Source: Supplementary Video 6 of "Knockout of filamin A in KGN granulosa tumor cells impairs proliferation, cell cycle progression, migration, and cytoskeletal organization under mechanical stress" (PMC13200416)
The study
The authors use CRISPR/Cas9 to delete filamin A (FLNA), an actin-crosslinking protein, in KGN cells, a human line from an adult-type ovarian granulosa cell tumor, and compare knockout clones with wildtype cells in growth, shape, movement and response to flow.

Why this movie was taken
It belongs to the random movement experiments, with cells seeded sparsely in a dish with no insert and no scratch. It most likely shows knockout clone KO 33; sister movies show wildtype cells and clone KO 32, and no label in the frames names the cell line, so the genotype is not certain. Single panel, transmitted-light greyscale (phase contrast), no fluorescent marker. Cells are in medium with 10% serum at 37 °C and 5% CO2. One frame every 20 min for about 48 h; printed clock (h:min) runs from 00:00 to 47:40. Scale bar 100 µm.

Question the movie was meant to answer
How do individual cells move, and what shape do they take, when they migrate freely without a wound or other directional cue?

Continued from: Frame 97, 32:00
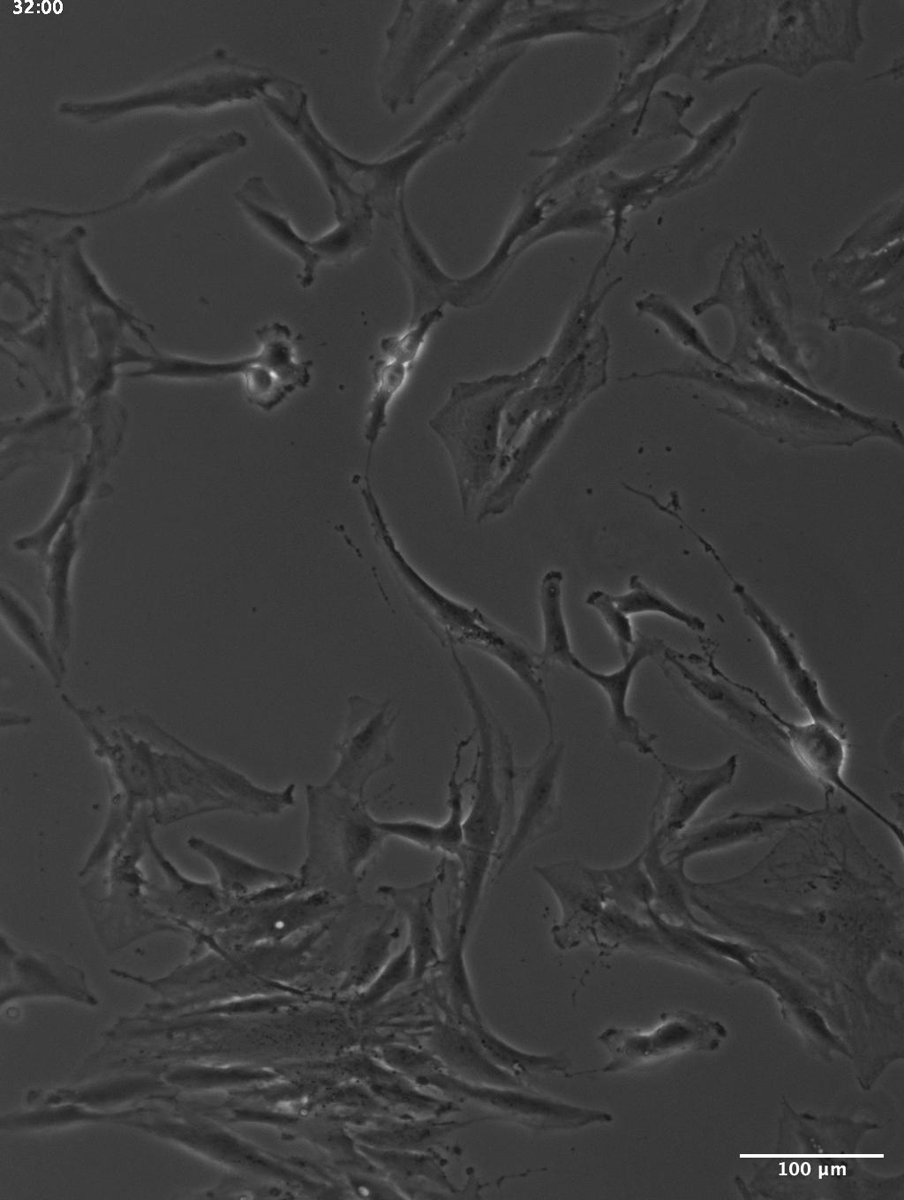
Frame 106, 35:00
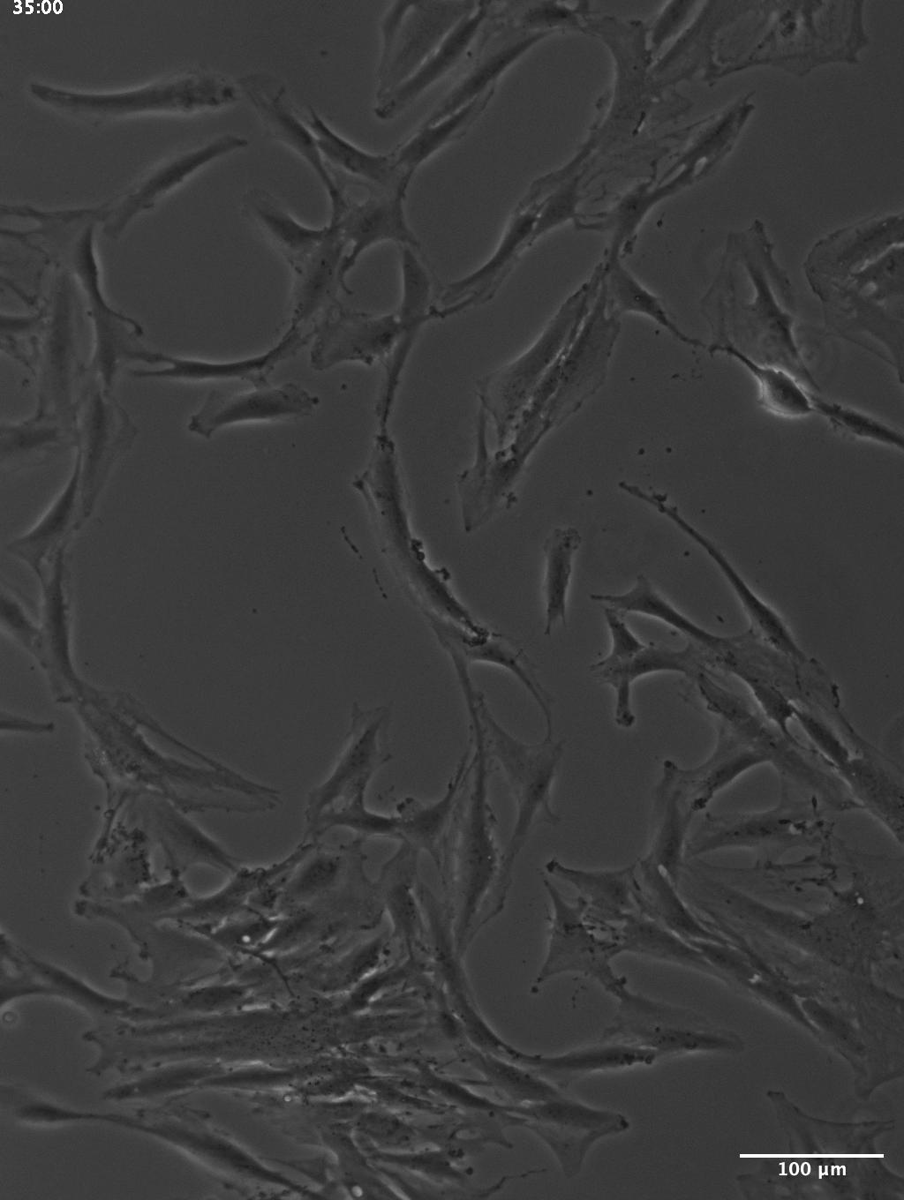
The cells coming out of division are turning regained grip into new contacts, and the gaps between groups are closing. The knobby protrusions on the left group's daughters are gone by 32:40, which favours ordinary division blebs over a lasting cortical defect. By 34:00 one daughter bridges along the retained process to the upper-left group, while its sister lies free beneath it. The many-lobed cell above the central strand also flattens by 32:40, and its likely daughters join the same group, completing a ring around open substrate.

In the bottom group, two cells contract and brighten by 33:00 and are flat at 33:20. A third, at the right end, shows two small bodies at 33:20 and is flat by 34:00, so division is best supported there. The bulging right-hand spindle becomes two-lobed at 32:20, then spreads, probably as two daughters.

One daughter of the tethered upper-right cell that cleaved at 30:20 moves its centre roughly 25 to 30 µm and touches the striated sheet of the upper centre by 34:00, while its rear stretches into a thread. At the other end of that thread a cell rounds within the last 20 min, tethers intact, probably entering mitosis.

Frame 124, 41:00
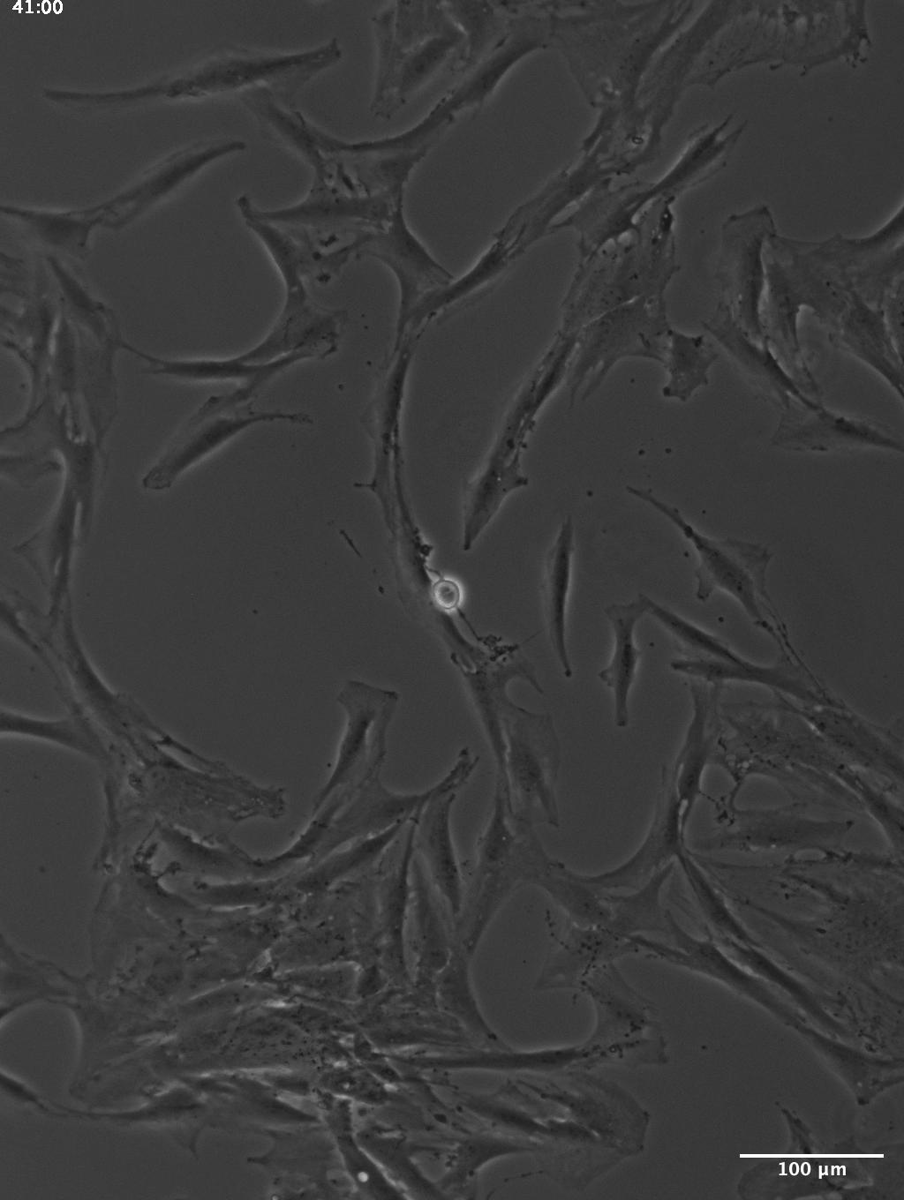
The cells are mostly elongating and knitting into continuous strands, and fewer are caught rounded, yet division itself helps close gaps. The cell rounded at right at 35:00 was mitotic: it is two bodies at 35:20 and flat by 36:00. A bottom-group cell likewise rounds at 36:00 and is two bodies at 36:20. A spindle between that group and the central strand rounds at 37:20, cleaves by 37:40 and respreads; one daughter fans into the open space and meets the lower-right group at about 39:00, joining the two groups. A central-strand cell, spread at 40:40, is a small, tethered sphere at 41:00, probably entering mitosis.

Tension and protrusion keep redistributing area. The striated sheet of the upper centre, which a bright seam divides into at least two cells, narrows to a long spindle after one of them briefly contracts at 37:20, while a neighbour spreads a broad lamella above it. The thread that ran from there toward the right-hand group is gone by 38:00, leaving a blunt lobe. The free spindle nearby lengthens from roughly 65 to 110 µm with little net travel. One bottom-group cell keeps a flat, widened front at the open space while its base stays anchored.

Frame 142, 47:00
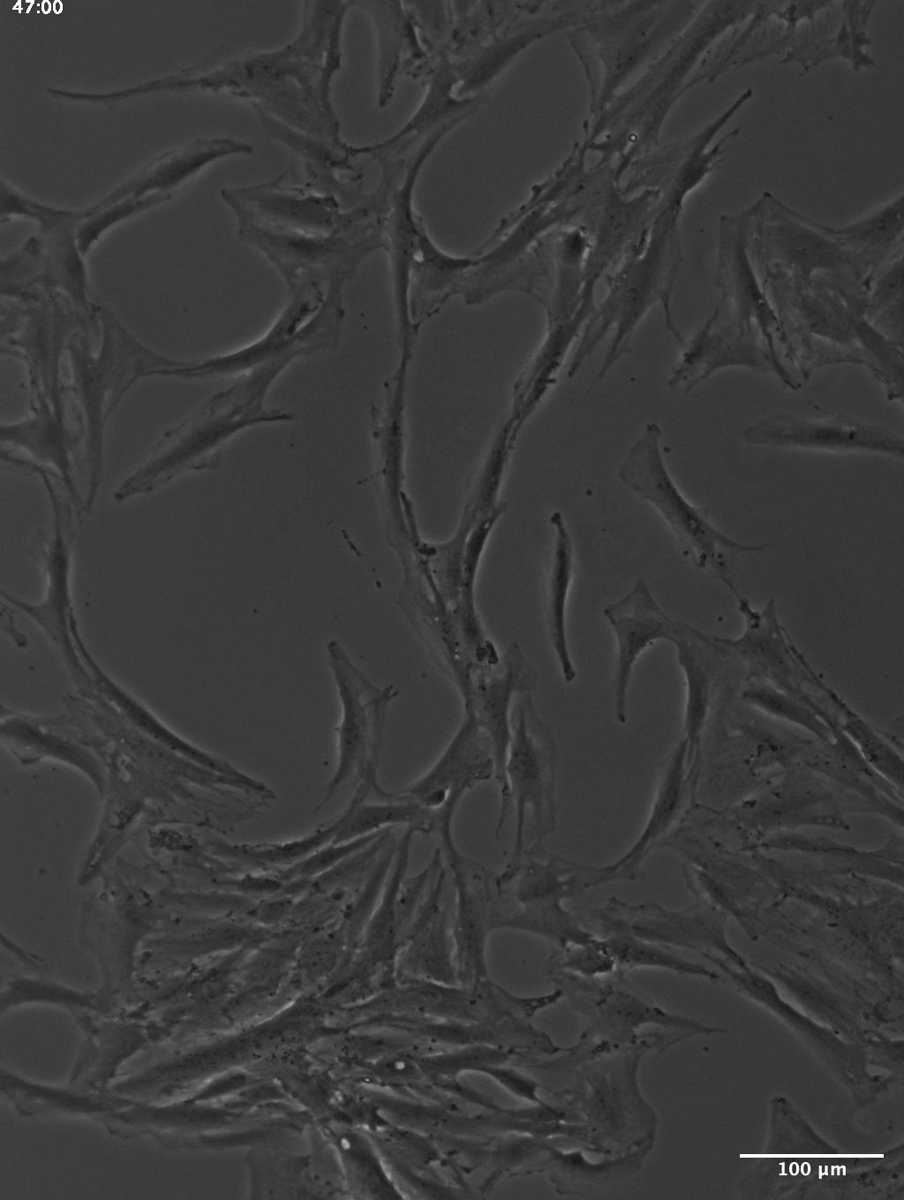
The cells are consolidating into a contractile network, and newly divided daughters supply some of its links. The tethered central sphere was mitotic: it is two bodies in line with the strand at 41:20. Its upper daughter extends a process to the tip of the former striated sheet, now a long spindle, and meets it by 42:00. That spindle's lower end contracts to a bright oval at 42:20 and re-extends by 43:00, probably dividing, and the junction persists through 47:00, so it is more than a passing touch. The bottom group's finger-like process likewise meets that strand by about 44:00–45:00 and becomes a bridge. Smooth concave edges around the gaps suggest actomyosin pulling between anchored points.

At the bottom group's right end a cell rounds at 41:40, shows two bodies at 42:00 and flattens by 42:40; another rounds at 45:00 and flattens within an hour, its cleavage less clear.

A right-hand cell separates from its group into a spindle by 44:00, whereas the isolated small spindle barely moves in 6 h. The flat-fronted cell narrows to a point, so its broad front did not produce sustained migration.

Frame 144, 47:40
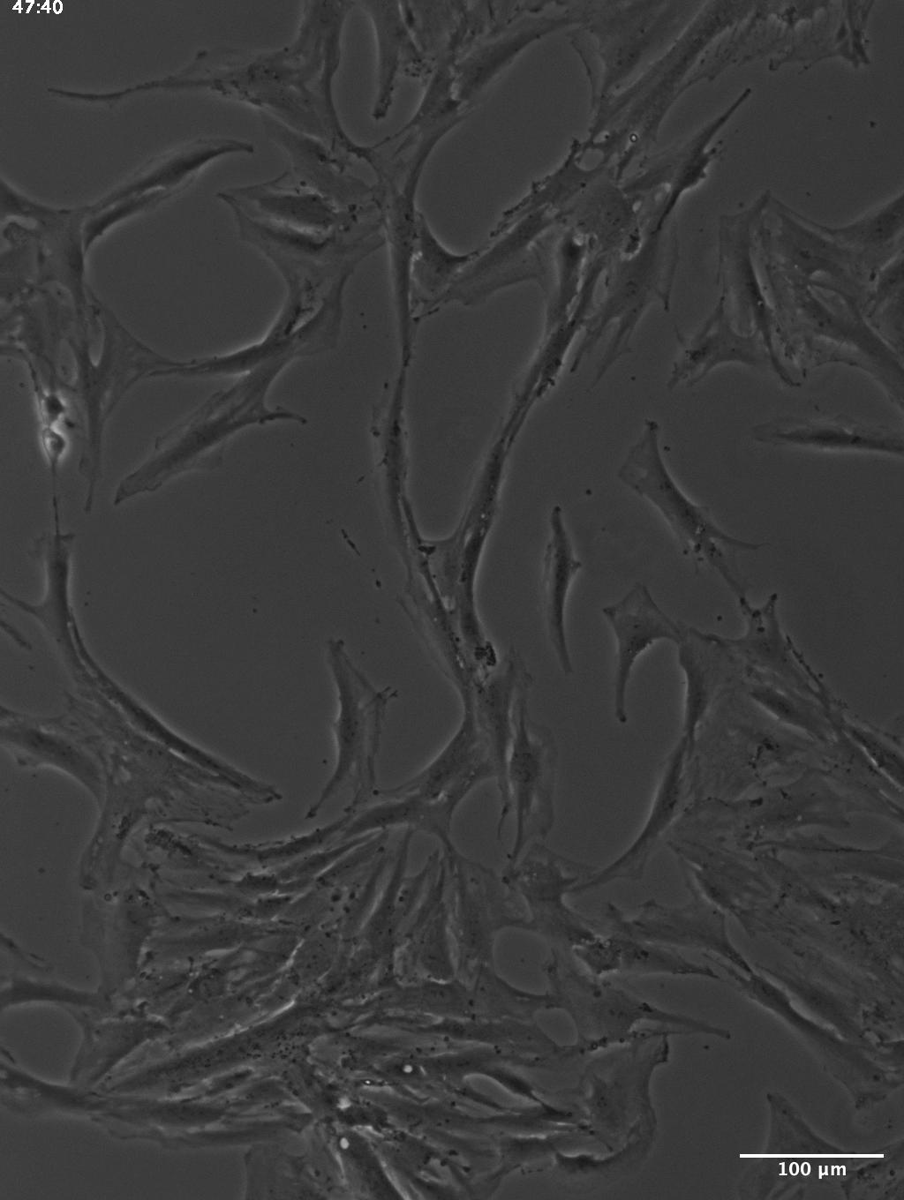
The network is dense enough now that even a dividing cell stays moored in it. In the left group, a cell that was still spread at 47:00 is a bright sphere at 47:20 and two joined bodies at 47:40, so rounding was mitotic and division was still under way at the end of the movie. The bodies line up with the thread running down to the long curved cell. In other cells, retraction fibres can orient the spindle [PMC7614879]; that may apply here, but the cleavage at 31:20, across its threads, shows the axis is not always set this way. As the connection thins to this thread, the curved cell's upper end is left blunt, with short side spikes, probably from a loss of shared cytoplasmic overlap and local spreading.

Elsewhere the bridges and concave edges hold, and the isolated spindle only puts out a small side protrusion. Over 48 h these cells have mostly divided, elongated and exchanged contacts, with little sustained crawling; whether filamin loss explains this needs the wildtype movie.

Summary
These KGN cells balance actin-driven protrusion and integrin grip against myosin contraction, and here that balance produced shape change and proliferation more than travel. At 00:00 they were sparse, variably spread, and either polarized or multipolar. Fronts split, retracted and reformed by 02:40, and bodies often moved less than a cell length while rear adhesions held on as tails and strands.

Division ran throughout. A spread cell typically rounded within 20–40 min, kept thin tethers, cleaved, and respread within about 20 min to 2 h (cleavage just after 02:40, again at 47:40). Many divisions clustered between about 23:40 and 32:00, although the growing number of cells contributes to that count.

From about 32:00 daughters and elongating cells bridged gaps: a daughter's lamella joined two groups at about 39:00, and another daughter linked two strands by 42:00. By 41:00–47:40 the dish held dense bundles and strands around open spaces with smooth concave edges, probably shaped by actomyosin tension between anchored points. Filamin A's role in this was not observed directly.

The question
The movie answers this partly. Unguided cells shift between broad lamellar, multipolar and spindle shapes, with long tails or processes common (00:00, 14:40, 25:00) and spindles and connected strands prominent later (32:00, 47:40). They move mostly by extending, retracting and exchanging contacts. Sustained directional crawling is rare: the clearest advances, of about 25–40 µm, were made by daughters leaving a sister (10:20, 27:20, 35:00), whereas an isolated spindle shifted less than 5 µm between 41:00 and 47:00.

Population speed and persistence were not measured, and division and crowding make later movement less free. The genotype is unconfirmed and no wildtype is shown here, so none of this can be assigned to filamin loss. In HT1080 cells, loss of filamin A alone had little effect on migration and caused no blebbing [PMC2773003], so a strong motility defect should not be assumed.

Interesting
Cells leave long-lived residues. A beaded remnant of the strand that parted by 23:20 is still visible at 47:40, and a cell aligned with a separate branched residue by 18:40. Persistence is clear; guidance is only suggestive. Membrane and integrin labelling, with removal or patterning of residues, would test it.

Neighbouring cells can divide together. Two adjoining spindles cleaved by 25:00, and another pair cleaved about 40 min apart, at 26:40 and 27:20. They may be sisters with inherited cycle timing, or this may be chance; confidence is low to moderate. Lineage tracking with a FUCCI cell-cycle reporter would distinguish these.

Retained threads seem to aid respreading without fixing the division axis. Daughters elongated along threads at 25:20, as known in other cells [PMC7614879], but another cell cleaved across its threads at 31:20. Confidence is moderate for respreading and low for spindle orientation. Spindle imaging on adhesive micropatterns, or laser cutting of threads, in wildtype, knockout and FLNA-rescued cells would show whether filamin A matters.

